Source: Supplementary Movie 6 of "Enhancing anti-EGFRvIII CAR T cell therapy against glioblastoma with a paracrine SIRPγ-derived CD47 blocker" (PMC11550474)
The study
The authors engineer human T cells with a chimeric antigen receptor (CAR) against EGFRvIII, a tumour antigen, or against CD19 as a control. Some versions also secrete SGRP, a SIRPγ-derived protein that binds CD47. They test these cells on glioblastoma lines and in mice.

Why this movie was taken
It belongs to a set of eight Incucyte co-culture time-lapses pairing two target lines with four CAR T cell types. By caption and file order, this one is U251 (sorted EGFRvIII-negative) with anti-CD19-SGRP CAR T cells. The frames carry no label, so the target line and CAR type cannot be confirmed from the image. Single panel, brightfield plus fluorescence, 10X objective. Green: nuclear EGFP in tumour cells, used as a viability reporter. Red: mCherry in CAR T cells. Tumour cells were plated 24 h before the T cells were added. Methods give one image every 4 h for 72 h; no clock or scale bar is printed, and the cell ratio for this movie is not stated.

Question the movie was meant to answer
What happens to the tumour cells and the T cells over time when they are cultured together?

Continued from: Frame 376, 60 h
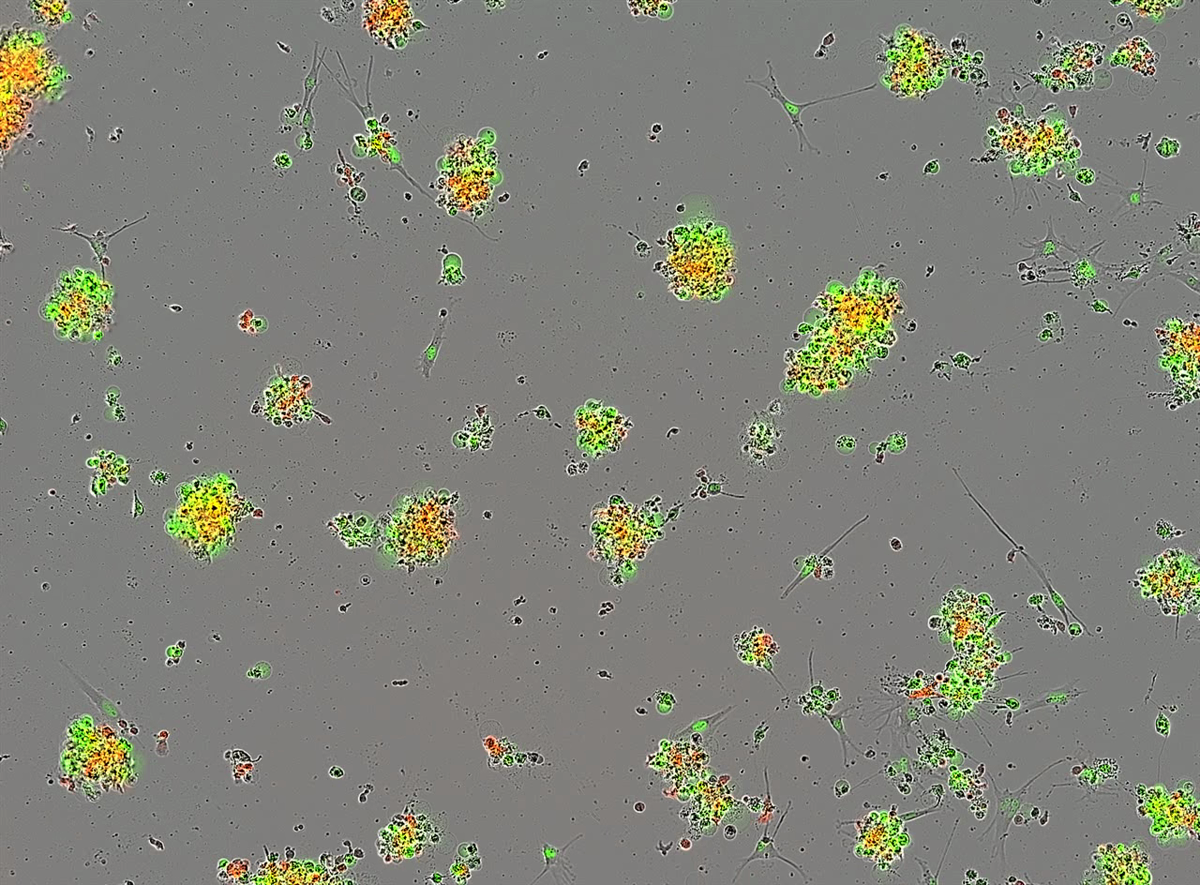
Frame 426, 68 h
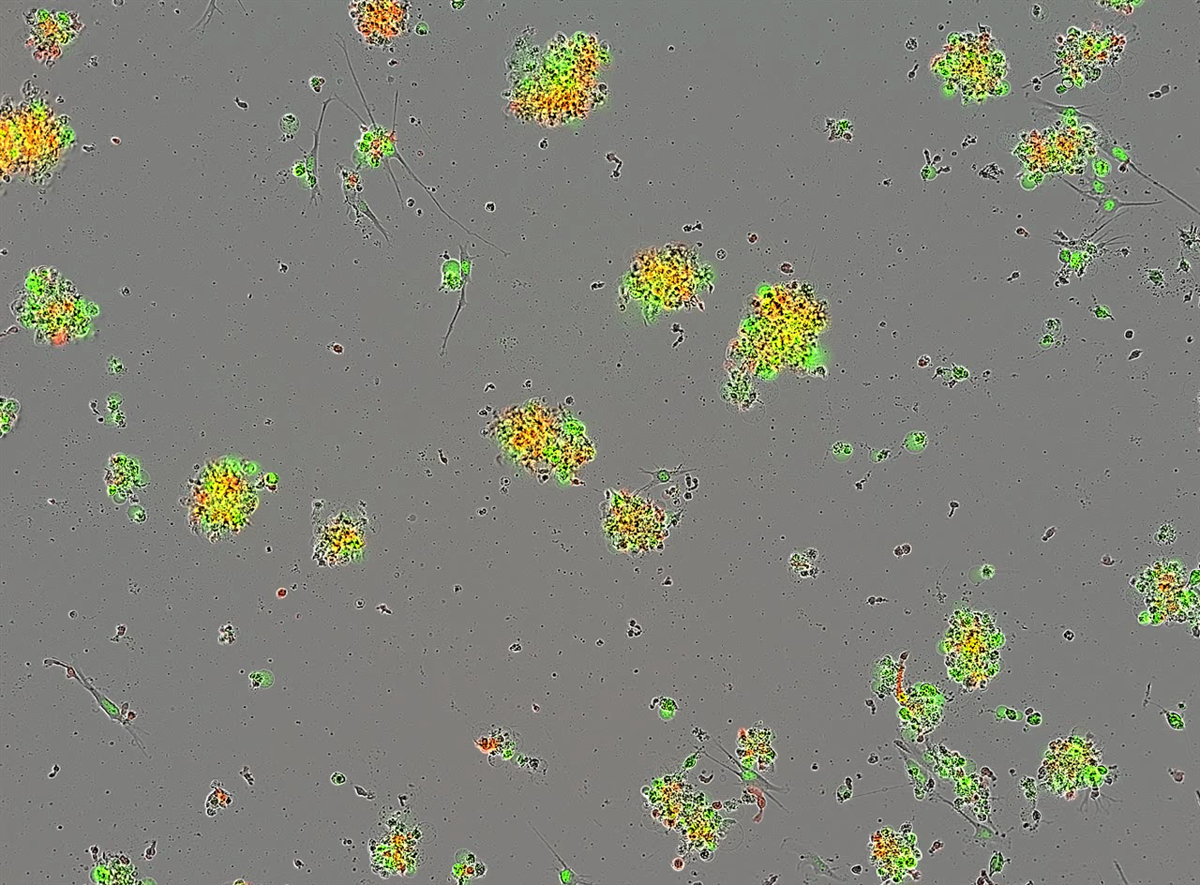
The aggregates keep merging, and the new masses show how little their cells mix at first. A mCherry-rich clump comes to lie beside an EGFP-richer neighbour by 64 h, and by 68 h they form one two-lobed body whose halves still differ. In the upper field, three clumps at 64 h probably become one. The large elongated mass rounds up and meets a pale granular cluster. Adhesion and contractile tension could do this, but drift must supply some encounters.

A small surviving tumour fraction is alive by behaviour, which is better evidence than EGFP in packed, dying cells. One spindle creeps up beside a ballooned cell that stays put. Another remains attached after the clump beside it leaves, even with small T cells touching it, so clump contact had not destroyed it. The long-tracked survivor fares worse: the spindle in its place at 60 h is gone by 64 h, and a granular cluster with a little EGFP and mCherry lies there through 68 h. If that spindle was the same cell, it probably died after some 16 h or more with T-cell-like bodies against it, so its earlier persistence was delay rather than lasting resistance. Resistance or waning T-cell function could still explain the others; mCherry signal still shows no clear expansion.

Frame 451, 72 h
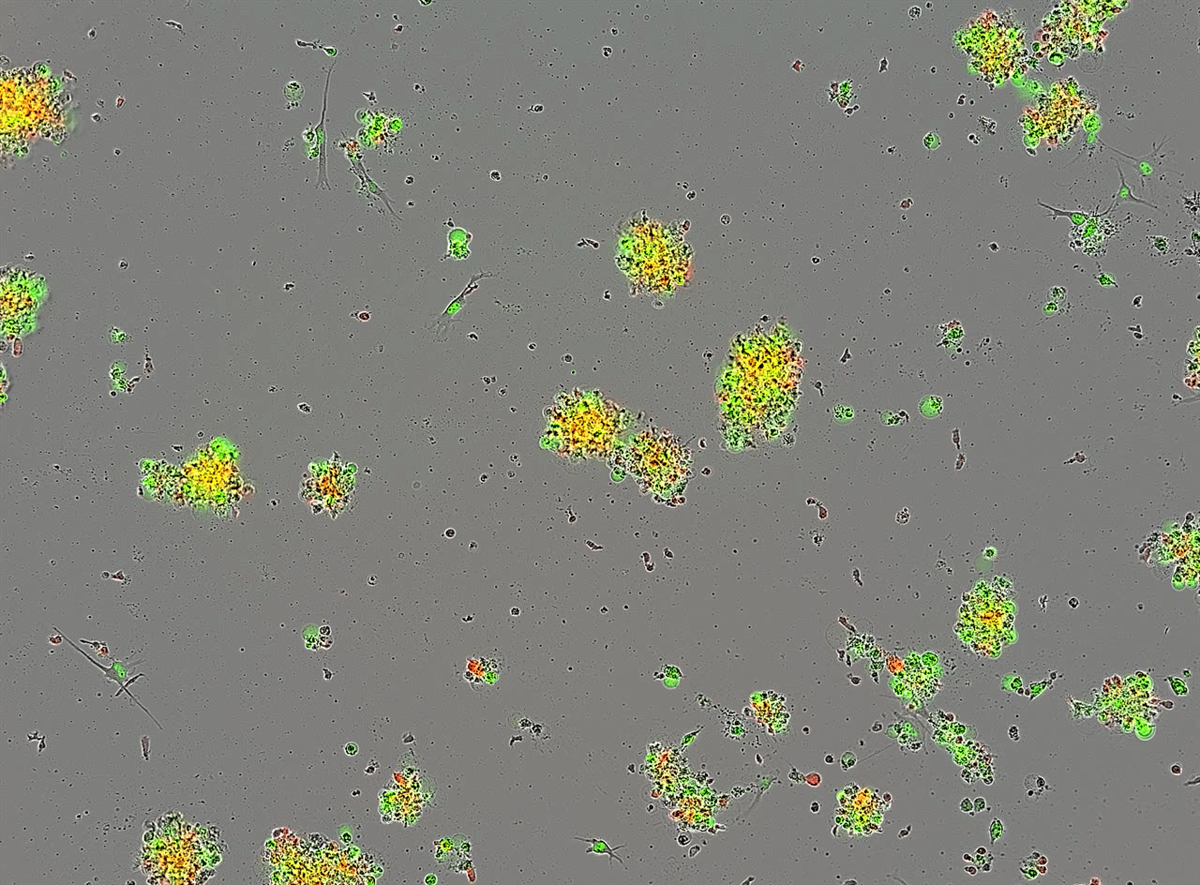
By 72 h the tumour population has become scattered, mostly isolated survivors among T cell–tumour aggregates, and killing or detachment probably continues. In the upper left, the cell or cells whose long processes radiated from an mCherry-positive cluster lose them within 4 h, leaving a granular, EGFP-positive clump. Other tumour cells still function: the spindle beside the ballooned cell has crawled away with a broad leading edge, carrying a small body that may be a T cell, while the ballooned cell stays put.

The aggregates are still coalescing. Two central masses now touch, and a spread cell that lay between them can no longer be identified; it may be dead, hidden or incorporated. The pale granular cluster now forms part of the elongated mass's edge, so aggregates also gather dying material.

The mCherry-positive area does not grow in these last 4 h. The four companion cultures captioned as mismatched pairs end as dense tumour sheets with single T cells, so this collapse is what an antigen-matched CAR would produce and is hard to reconcile with an anti-CD19 CAR on U251. Either this culture differs from its caption or an antigen-independent attack arose only here; this movie cannot decide, nor isolate SGRP's contribution.

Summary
T cells kill by gripping a target, forming a synapse and releasing perforin and granzymes; a CAR normally requires its antigen to trigger this. At 0 h the tumour cells form a gapped monolayer with EGFP-filled nuclei, among small, round, mostly single T cells. Within 4 h about 70% of the compact T-cell bodies disappear as such; by 12 h mCherry-positive cells lie flattened and wedged between tumour cells, rounded, blebbing tumour cells are more frequent, and the nuclear count has barely risen. Tumour loss outpaces growth by 20–24 h: survivors retract into spindles, and dying cells gather with T cells into clumps. By 32–40 h bare areas join and T cells concentrate in fewer, larger clumps; by 48 h the last dense tumour islands have thinned. From 48 to 72 h clumps merge, and sometimes split, as soft, weakly anchored masses, probably through adhesion, tension and drift. Scattered survivors remain at 72 h, at least one still crawling. Balloons beside clumps suggest lysis. EGFP persists in blebbed bodies, so it overstates survival.

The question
The attached tumour population collapses, mainly between 16 and 48 h, while the T cells go from single to spread to densely clumped with dying tumour cells. The frames at 0, 24, 48 and 72 h show this clearly, so the movie answers the descriptive question well. It answers the cause only partly. There is no T-cell-free control here, but four distinct companion recordings, all captioned as mismatched CAR–target pairs, instead grow into dense sheets among mostly single T cells. One is captioned with the same anti-CD19-SGRP T cells, on EGFRvIII-positive U251. Background death, SGRP alone or shared alloreactivity therefore explain this collapse poorly, unless donor or dose differed. It looks like antigen-matched killing, so the caption may not match this culture. Two companion files captioned as different pairings (Movies 5 and 7) show the same recording, so labelling in the set is uncertain. Nuclei at 0 h are also closer in size to those in the recordings captioned EGFRvIII-positive, which is only suggestive. The two recordings captioned EGFRvIII-positive with an anti-EGFRvIII CAR were not compared. SGRP's contribution cannot be isolated, and clumping prevents reliable late counting.

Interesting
1. The mCherry-positive area rises about tenfold from 0 to 24 h, and by about half again to 48 h, then changes little, whereas in the two companions with bright mCherry it declines overall by 72 h. Spreading, division or activation-raised reporter expression could all contribute. The rise is fairly certain, the cause is not. Dye-dilution and flow-cytometry counts would separate them.

2. A few tumour cells outlast the collapse, some despite T-cell contact, but the long-tracked one was probably dead by 64 h after many hours of contact. Survivors could resist death, have lost the recognised ligand, or face exhausted T cells. Persistence is clear, resistance a guess. EGFRvIII staining of recovered survivors, and re-challenge with fresh T cells with and without HLA class I or NKG2D blockade, would test this, the recognition route and the identity of the culture.

3. Dying cells form balloons, some filled with EGFP and others pale. This could be gasdermin-driven lysis or secondary necrosis. I am moderately sure that membranes fail, unsure how. Caspase-3/7 and membrane-impermeant dyes, imaged every few minutes in gasdermin-E-knockout and control targets, would order the events.

